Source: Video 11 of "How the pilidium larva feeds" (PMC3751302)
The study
The authors use high-speed video of restrained, lab-reared pilidia (the planktonic larvae of the nemertean worm Micrura alaskensis) to study how they feed on small single-celled algae. The larva has a ciliated outer margin with two lappets; between these, a funnel-shaped buccal cavity leads to the entrance of a round stomach. Ciliated buccal ridges run along the funnel's posterior wall.

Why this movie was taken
It is a closer view of the inside of a living larva given the cryptomonad alga Rhodomonas, a motile flagellate, as food. Transmitted-light grey-scale imaging (apparently DIC), single focal plane, no fluorescent markers, one panel. The large dark rounded body at upper right is probably the stomach, although nothing is labelled in the frames. Recorded at 500 frames per second and played at 30 (about 16x slow motion); the file contains repeated frames, so the real time between distinct images is uncertain, and no clock is printed. Scale bar 50 µm.

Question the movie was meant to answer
How do an algal cell and the larva's internal cilia behave while the cell is inside the buccal funnel, and where does the cell go?

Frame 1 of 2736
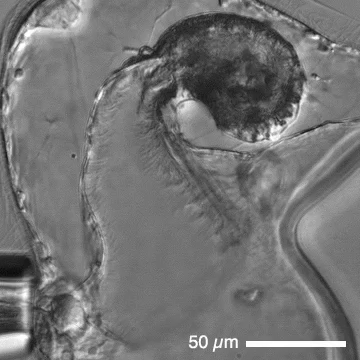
This pilidium is a feeding larva whose thin outer and buccal epithelia enclose a clear, gel-filled blastocoel crossed by fine strands, probably muscle or mesenchyme cells. The buccal funnel narrows toward the dark, rounded body that is probably the stomach, whose granular contents fit a gut packed with food or digestive inclusions. Both funnel walls in this plane carry cilia: a short, fairly even fringe lines the smooth wall, while denser, longer tufts cover the oblique band opposite, probably a buccal ridge on the posterior wall. The ridge cilia thicken toward the narrow stomach entrance, where they could act on cells about to be swallowed.

In ciliary feeders generally, beating cilia drive water and carry particles, but water drawn into a blind funnel must also get back out, so the larva has to keep food while releasing water. The movie tests how it does this with a prey cell that can swim.

At this moment the funnel is open and its lumen mostly empty. A blurred body about 10 µm across lies in the lower funnel, away from the stomach entrance; its size fits a *Rhodomonas* cell slightly out of focus, but only movement will confirm that. A single frame cannot show beat direction or flow.

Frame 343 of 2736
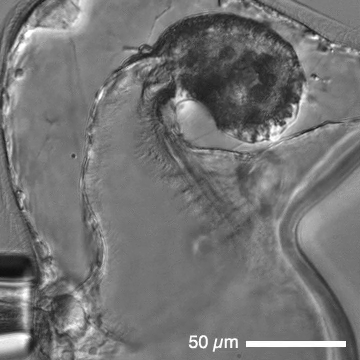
The larva is carrying the suspended body inward, so food transport up the funnel has probably begun. The body moves about 35 µm, first obliquely away from the side wall into the open lumen, then bending toward the stomach, and it ends just off the outer end of the ridge without visibly touching it. It brightens and dims as it goes, probably by turning or shifting through focus. The smooth, gently curving path suits a cell carried by ciliary current, but *Rhodomonas* also swims, so its own flagella could contribute. The ridge cilia beat in regular waves, one cycle every 50–60 frames, and the waves run from the stomach end toward the funnel mouth, opposite to the body's travel. Cilia whose power stroke opposes their wave would push water inward, but the stroke itself is not resolved.

The stomach is also working: dark, rounded bodies, probably earlier-eaten algae, sweep along its inner side away from the entrance and around the cavity, while granules in its wall stay put. Stomach cilia probably drive this stirring, mixing food during digestion; the wall shows no squeezing.

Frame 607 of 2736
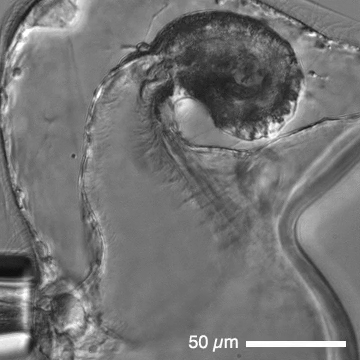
The larva is now carrying the probable alga along the buccal ridge toward the stomach entrance. The body travels about 50 µm, running nearly parallel to the ridge at the outer edge of its tufts. It fades and changes from a bright outline to a dark smudge, probably as it leaves the focal plane, so its final position among the longer inner tufts is less certain. It shows no clear stop or reversal, and it has not entered the stomach.

This steady path along the band supports transport by a current that the ridge cilia help drive. Direct pushing by cilia remains possible because the body passes so close to their tips, and swimming is not excluded.

Inside the stomach, the dark food mass keeps circulating: it passes down the far side, then back through the lower cavity toward the entrance side. The clumps change shape as they turn while the wall holds its outline, which again favours ciliary stirring over muscular squeezing.

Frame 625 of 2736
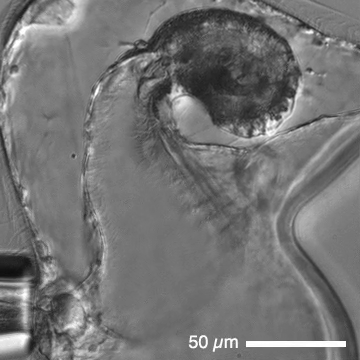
The larva keeps creeping the probable alga along the inner ridge, still just outside the stomach entrance, while it stirs its earlier meal. A dark smudge with a paler centre lies among the longer inner tufts and shifts about 4 µm inward. Roughly 1.5 µm of that belongs to the tissue, because the stomach, ridge and upper funnel jerk in the same direction over these frames while the flank beside the holding pipette stays still. The rest is true progress at about the earlier pace, so the cell is not held there. It lies out of focus among cilia, so contact and gripping cannot be judged.

The ridge cilia keep their slow rhythm, as their tufts go from separate spikes to a more blended fringe. In the stomach, one dark clump sinks a few micrometres on the far side while the mass on the entrance side rises, continuing the same circulation. The stomach moves without narrowing, so cilia remain the likelier drive for stirring.

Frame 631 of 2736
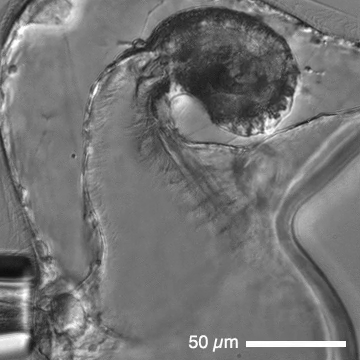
The larva's tissue jerks slightly over this very short interval, but no food transport can be measured. The stomach, ridge and upper funnel move together by about 1 µm away from the funnel mouth, while the flank beside the holding pipette stays still. This is the tail of a quick shift that began a little earlier, so it is probably a small muscular twitch or rocking about the held flank, not drift of the whole animal.

The dark smudge with a paler centre stays among the inner ridge tufts, out of focus but still distinct from the cilia crossing it, so it is probably still the alga. It is neither gripped nor swallowed as far as the frames show.

Along the ridge, the blended fringe separates again into pointed tufts, and the long curved strands near the stomach entrance straighten and shift. This fits one phase of the slow ridge beat, since the interval covers only a small part of a cycle. Stomach clumps move hardly more than the tissue itself, so this interval adds nothing about stirring.

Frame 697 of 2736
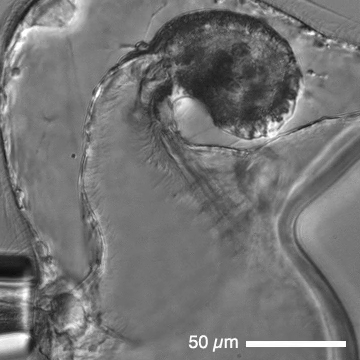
The larva moves the probable alga farther inward, bringing it close to the stomach entrance. The dark smudge shifts about 15 µm up along the inner ridge tufts and resolves into a small rounded body with a paler centre, lying just below the long curved strands that guard the entrance. Over the same frames the stomach and ridge relax about 2 µm the other way, back toward the funnel mouth, so tissue movement does not carry the cell.

The alga advances with no clear reversal and has not entered the stomach. The ridge tufts and long strands keep changing shape, so a ciliary current, direct contact with cilia, or both could be carrying it; swimming remains possible. Nothing yet shows the strands gripping it.

In the stomach, the dark mass rises on the entrance side while a rounded clump passes a few micrometres across the upper cavity toward the far side. This matches the earlier circulation, and the wall again keeps its shape.

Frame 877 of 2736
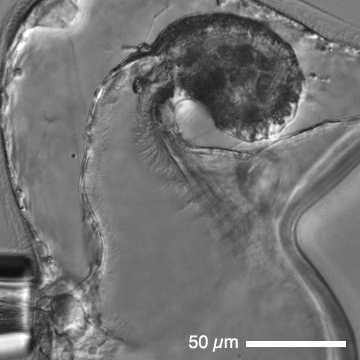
The larva has brought the probable alga up to the stomach entrance, where it slows sharply but is not swallowed. It first climbs about 14 µm off the inner ridge tufts to the outer side of the long curved strands. It then turns toward the entrance and creeps only about 5 µm, of which 1–2 µm is movement of the stomach and upper funnel themselves. It changes from a bright-centred blur to a sharp, dark-rimmed body about 8 µm long, a size that fits *Rhodomonas*, as it turns or comes into focus.

Slowing against the strands suggests contact: these long cilia may be checking the cell while the current keeps pressing it inward. A weaker current or the alga's own swimming could also explain it, and no grip is resolved. The ridge cilia keep the same slow rhythm, so the slowing does not come from a change in their beat.

In the stomach, clumps cross the upper cavity and start down the far side, where rounded, cell-sized bodies become distinct, probably earlier-eaten algae. Stirring therefore continues in the same direction, with no squeezing of the wall.

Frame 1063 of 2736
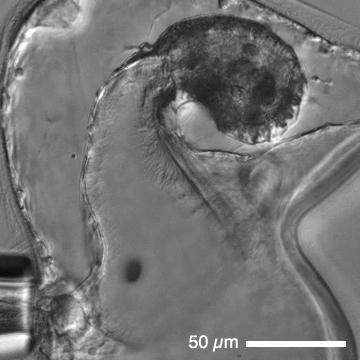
The alga breaks away from the stomach entrance in two rapid jumps and ends far down the funnel instead of being swallowed. It first stays against the long strands, then shoots about 20 µm into the lumen toward the smooth wall within roughly 15 frames. It drifts back about 15 µm to the inner ridge as a blurred body. A second, longer jump then takes it about 75 µm outward, slowing to a stop near the funnel mouth. It can be followed throughout, so it is the same cell.

At its peak the alga covers about 2.5 µm per frame, more than ten times its earlier inward pace. The ridge cilia keep their slow rhythm of about 50 frames per cycle, so no visible change in their beat drives it out. An escape response powered by the alga is therefore likely, either by swimming or by the jumps cryptomonads can make; a push from the strands could contribute only near the entrance. The strands bend and straighten after it leaves, so any contact was reversible.

Stomach clumps continue down the far side, so stirring of earlier food goes on.

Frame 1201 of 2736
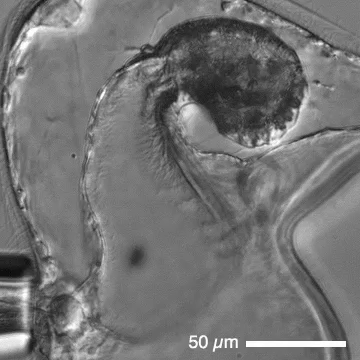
The larva answers late in this interval by switching its buccal ridges to a much faster beat. The ridge cilia cycle every 50–60 frames until shortly before the end, then about every 16 frames, more than three times as fast, within a cycle or less. Their waves still run outward toward the funnel mouth, so direction has not reversed.

At almost the same moment the tissue contracts: the outer body margin near the ridge has moved about 3 µm and the stomach just over 1 µm toward the funnel mouth, while the smooth wall stays fixed. Muscle and cilia therefore seem to act together, probably through a shared nervous signal, though the trigger is not visible.

The escaped alga hovers near the funnel mouth for most of the interval, then shifts about 5 µm inward just as the fast beat begins. That timing favours a stronger inward current over renewed swimming.

In the stomach, a rounded body crosses the upper cavity toward the far side while the dark clump moves down and toward the entrance side, drawn into a band. Circulation continues in the same direction, shearing the food.

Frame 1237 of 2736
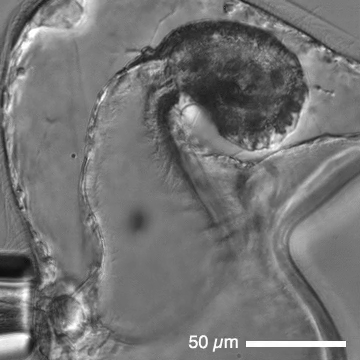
The larva is drawing the escaped alga back toward the stomach with its ridges now beating fast. The cilia cycle about every 16 frames, and the alga travels about 18 µm inward up the open lumen, roughly half a micrometre per frame. That is three to five times its pace on the first approach, when the ridges beat slowly. The cell keeps a similar blurred outline and shows no stop or reversal. It stays well clear of the ridge cilia, so direct pushing is unlikely here; a ciliary current is the best explanation, although steady swimming could add to it.

The contraction also continues. The stomach, the wall beneath it and the outer margin shift 2–3 µm toward the funnel mouth while the smooth wall stays nearly fixed, folds form in the tissue behind the ridge, and a curved margin sharpens across the outer lumen, probably the funnel or lappet edge. The alga moves the opposite way and much farther, so tissue displacement does not explain its return.

Stomach clumps keep rearranging, with no clear narrowing of the wall.

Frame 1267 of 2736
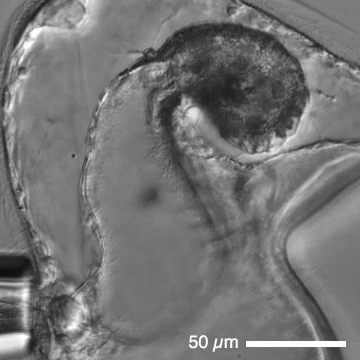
The larva keeps carrying the alga back toward the stomach, with the ridge cilia still beating fast, and now draws it toward the ridge as well. The cell travels about 14 µm, at nearly the pace of the previous interval, without reversing. It first moves mainly up the lumen, then bends toward the ridge and slows somewhat. It ends some micrometres short of the ridge tufts, so water flow rather than direct pushing probably steers it. Its smudge becomes more oblique, as if the cell is turning, and swimming could still contribute.

This second approach suggests that the current offers prey repeated chances at capture. The long strands at the stomach entrance, now sharper and straighter, hang down into the funnel where they could meet the cell.

In the stomach, a rounded body, probably an earlier meal, sinks several micrometres on the far side, beyond the stomach's own 1–2 µm shift, so stirring continues in the same direction.

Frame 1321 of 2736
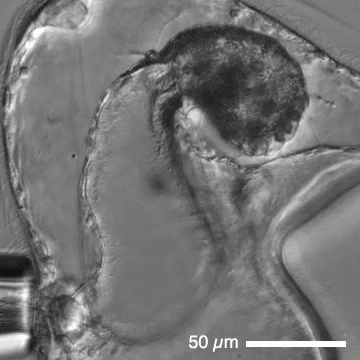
The larva now carries the alga up alongside the buccal ridge, returning it to much the same route as its first approach. The cell first swerves about 7 µm toward the ridge and slightly outward, darkening briefly, so it does not simply follow the earlier inward drift. Its own flagella or an eddy near the ridge could cause this. It then turns and moves inward about 10 µm nearly parallel to the ridge, more slowly and without reversal, as a blurred smudge. It stays around or just beyond the tuft tips, which suits water moved by the ridge cilia, though contact and swimming remain possible.

The long strands near the stomach entrance now lie closer to the inner ridge, but the alga has not reached them. The wall beneath the stomach and the tissue behind the ridge shift 1–2 µm toward the funnel mouth, opposite to the alga's inward run, so local bending, probably muscular, continues.

In the stomach, the rounded body on the far side sinks about 7 µm, continuing the circulation.

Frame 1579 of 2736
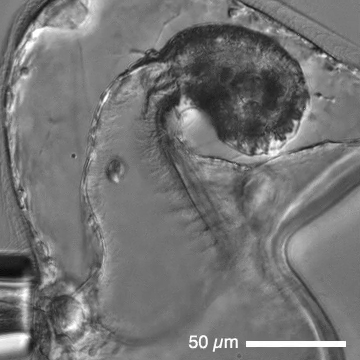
The larva brings the alga close to the stomach entrance again, but the cell escapes a second time. It follows the ridge inward for about 43 µm, speeding up over the last stretch, and reaches the outer side of the long strands in focus. It then turns and darts about 37 µm outward toward the smooth wall in under 20 frames, pointed end with a bright inclusion leading. The cell stays in view throughout, so it is the same one. A reversal several times faster than the approach, with the cell oriented along its path, suggests the alga powers the escape. The strands lie beside it as it turns and hang out into the lumen afterward, so contact is possible but not resolved.

The contraction peaks and begins to ease. The clear blastocoel space behind the inner ridge widens again, the folds smooth out and the parallel fibres along the ridge return to view, restoring much of the shape seen before the contraction. Relaxing muscle probably allows this.

The ridge cilia remain fast but slow gradually, from about 18 to about 22 frames per cycle, and stomach clumps continue crossing to the far side.

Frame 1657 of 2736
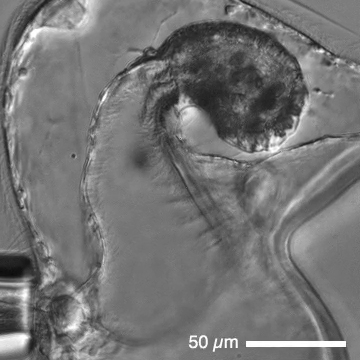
The escape runs out on the smooth-wall side, and the larva draws the alga into a third approach. The cell first travels about 20 µm farther outward along that wall, then is pulled across toward the ridge and fades into a blurred smudge, so it is probably leaving the focal plane. It moves inward about 23 µm on a diagonal, quickly at first and then slowing until it almost stalls just off the ridge tufts, well short of the stomach entrance.

Out along the smooth wall, across, and back beside the ridge is nearly a closed loop. This could reflect recirculating flow that lets water out while returning food to the ridge, although the fast outward leg looks powered by the alga itself. The late slowing could come from calmer water, swimming against the current, or movement in depth; no ciliary contact is resolved.

The stomach and outer margin move back 2–3 µm as the contraction relaxes. The long strands bend back toward the inner ridge, and the ridge cilia keep a fast, regular beat. In the stomach, one dark rounded body rises about 9 µm toward the upper cavity, well beyond the organ's own movement, so stirring continues as before.

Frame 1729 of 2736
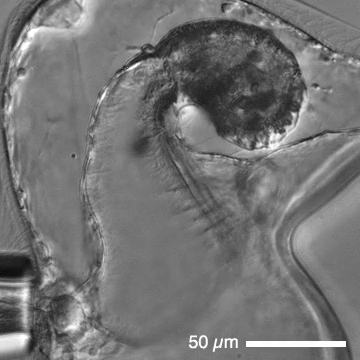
The larva's third approach with the probable alga slows almost to a halt, leaving the cell beside the inner ridge, short of the stomach entrance. The alga creeps about 5–6 µm inward, mostly early in the interval. Of this, about 1.5 µm could be tissue movement: the stomach and the wall beneath it shift inward by that much while the smooth wall stays nearly fixed, perhaps as the earlier bending relaxes. The cell remains a blurred, slightly oblique smudge just off the ridge tufts. Slow water there, swimming against the current or ciliary contact could each hold it back; no contact or capture is resolved.

Ridge tufts keep changing shape as they beat, and the long strands at the entrance lose their distinct curve and blend with the inner ridge.

In the stomach, a rounded body crosses about 8 µm toward the far side through the upper cavity, while a large clump below shifts about 5 µm toward the entrance side and tilts flatter. These opposite movements directly show the rotating, shearing circulation, still without squeezing of the wall.

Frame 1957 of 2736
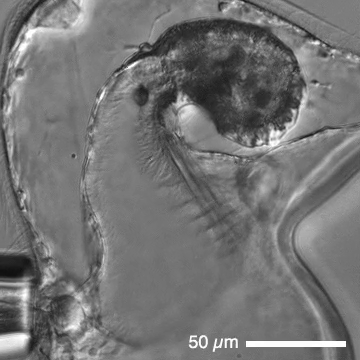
The larva's third approach recovers from its near-stall and brings the probable alga about 24 µm inward, to just outside the stomach entrance. The cell first edges slightly away from the ridge, then speeds up and curves around the ridge's inner bend toward the entrance before slowing again over the last few micrometres. It never reverses, so the earlier stall was a pause rather than ciliary capture. Following the bend suits a current steered by the ridge cilia, though swimming could still contribute. The alga sharpens from a smudge into a dark, tapered body about 9 µm long, so it has come into focus and probably turned, which strengthens its identification as *Rhodomonas*.

The inner ridge cilia now resolve as fine, splayed shafts reaching close to the cell, but no grip or swallowing is shown. The final slowing resembles the first approach, so the entrance may again be checking the cell.

In the stomach, the flattened clump breaks up and rounded bodies appear lower on the far side, as stirring continues without squeezing.

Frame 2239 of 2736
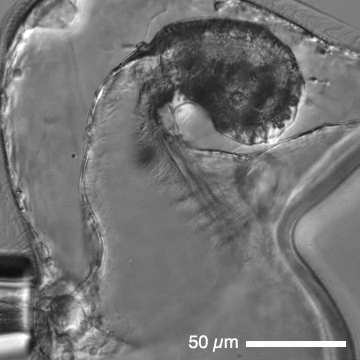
The larva loses the probable alga at the stomach entrance a third time, but keeps it in the funnel. The cell first shoots about 29 µm outward into the open lumen, away from the ridge, then returns about 16 µm to the inner ridge as a blurred body, probably out of focal plane. It next slides outward along the ridge for nearly 20 µm before turning and creeping back inward 8–9 µm, far more slowly than it escaped.

This zigzag resembles the first escape. Sliding outward beside the ridge opposes the earlier inward transport there, so a passive closed loop no longer explains the whole path: the alga probably swims or jumps, and the current then recaptures it. Cryptomonads are known to jump by firing ejectisomes, but no discharge is visible, and outflow at another depth could contribute.

The long curved strands at the entrance show clearly again once the cell has left, holding nothing. Ridge tufts keep beating. In the stomach, a ring-shaped body, probably eaten food, comes into view near the centre while darker clumps rearrange around it, so stirring continues without squeezing.

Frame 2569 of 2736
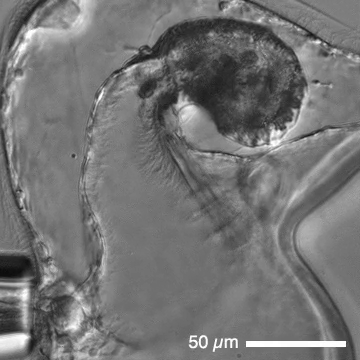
The larva has brought the probable alga to the stomach entrance a fourth time, now nestled against the long curved strands, but has not swallowed it. The cell travels about 35 µm inward without reversing. It runs alongside the inner ridge tufts, swings slightly into the lumen and slows, then speeds up and bends toward the entrance. Over the last stretch it moves under 2 µm, little more than the body's own drift. It sharpens from a smudge into an oval, dark-rimmed cell, so it has entered focus.

The repeated route supports a steady ciliary current converging on the entrance, with swimming still possible. The strands curve just below the cell and partly overlap it, so contact is more likely than in earlier approaches, but grip is unproven: a similar slowing preceded the first and third escapes.

The ridge cilia keep beating, now seen as a finer fringe. In the stomach, the ring-shaped body disappears from view and a rounded one shifts across the upper cavity toward the far side, continuing the stirring.

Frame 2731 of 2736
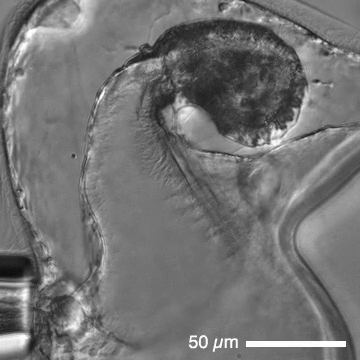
The larva swallows the alga: the fourth approach ends with passage through the stomach entrance instead of an escape. The cell swings its long axis toward the opening and creeps about 13 µm in between the dark margins of the entrance over some 80 frames. It then speeds up about sixfold and slips through. A rounded body of cell size next appears just inside, runs along the stomach roof and joins the food turning toward the far side. It darkens and changes outline on the way, so its identity is probable rather than certain, but no cell remains in the funnel.

As the cell goes in, the long curved strands lie on its funnel side and stay bowed across the entrance afterward. They may push it inward or block its retreat. A muscular sphincter separates funnel from stomach in this species (PMC3014920), but the entrance shows no clear squeezing here, so cilia and inflow are the likelier drivers; swimming cannot be excluded. Capture thus seems to depend on repeated delivery until one approach succeeds.

The ridge cilia beat more slowly than at their peak but still faster than before the contraction. A dark body in the stomach descends about 14 µm toward the entrance side, so stirring continues.

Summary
The pilidium's ciliated funnel repeatedly delivers one *Rhodomonas*-like cell to the stomach entrance until it goes in. No clock is printed; the movie covers at most about 5.5 s if every file frame is a separate 2 ms image, so times are given as frames. The alga moves up the lumen and along the buccal ridge (frames 1–697), slows against long curved strands, probably cilia, at the entrance (by 877), then escapes in two jumps (about 930 and 1010) and stops near the funnel mouth. Around 1188 the larva responds: the ridge beat quickens more than threefold, from 50–60 to about 16 frames per cycle, as the tissue contracts, and the alga is drawn back. A second approach fails at about 1561, a third at about 1971. The fourth rests against the strands at 2569 and enters the stomach at about 2650–2670. The ridge beat slows gradually after its jump, to about 27–39 frames per cycle, and the contraction relaxes. Inside the stomach, earlier food circulates without wall squeezing, probably stirred by cilia.

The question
The movie answers most of it. The cell loops within the funnel through three failed approaches, followed continuously, and on the fourth passes the entrance; a rounded body, probably the same cell, then joins the circulating food. The ridge cilia beat in waves that run outward along the ridge, opposite to the cell's travel, and these waves never reverse; what changes is their rate. If frames are 2 ms apart, that is roughly 8–10 beats per second before the switch and about 30 just after. The alga's return at three to five times its first pace as the fast beat begins supports a ridge-driven inward current. The escapes, several times faster still, occur without a change in ridge rhythm and are probably the alga's own. Power-stroke direction, water flow and what the strands do to the cell are not resolved.

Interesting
1. The ridge switch around 1188 comes within a few frames of a contraction that moves the outer margin more than 10 µm by about 1411 and mostly relaxes by 1811. Another movie of the study shows a similar slow-to-fast change in the ridges around a capture, so this may be a coordinated capture response set off again. I am confident of the timing, not of the trigger. Recording with cilia-beat tracking while touching the funnel or blocking nerves or muscle would test it.

2. Escapes start at or near the entrance strands, or at the inner ridge, and are far faster than approaches. Contact may trigger an escape jump that the current then undoes. I am fairly confident the alga supplies the power. Comparing live algae, immobilised algae and beads, with tracer particles for flow, would separate swimming from current.

3. Stomach food moves toward the far side through the upper cavity and back below, about once per 600 frames in the first half, while the wall keeps its shape. Steady stirring could aid digestion and clear the entrance. I am fairly confident of circulation, less of its ciliary cause; flow mapping and reversible ciliary arrest would test it.

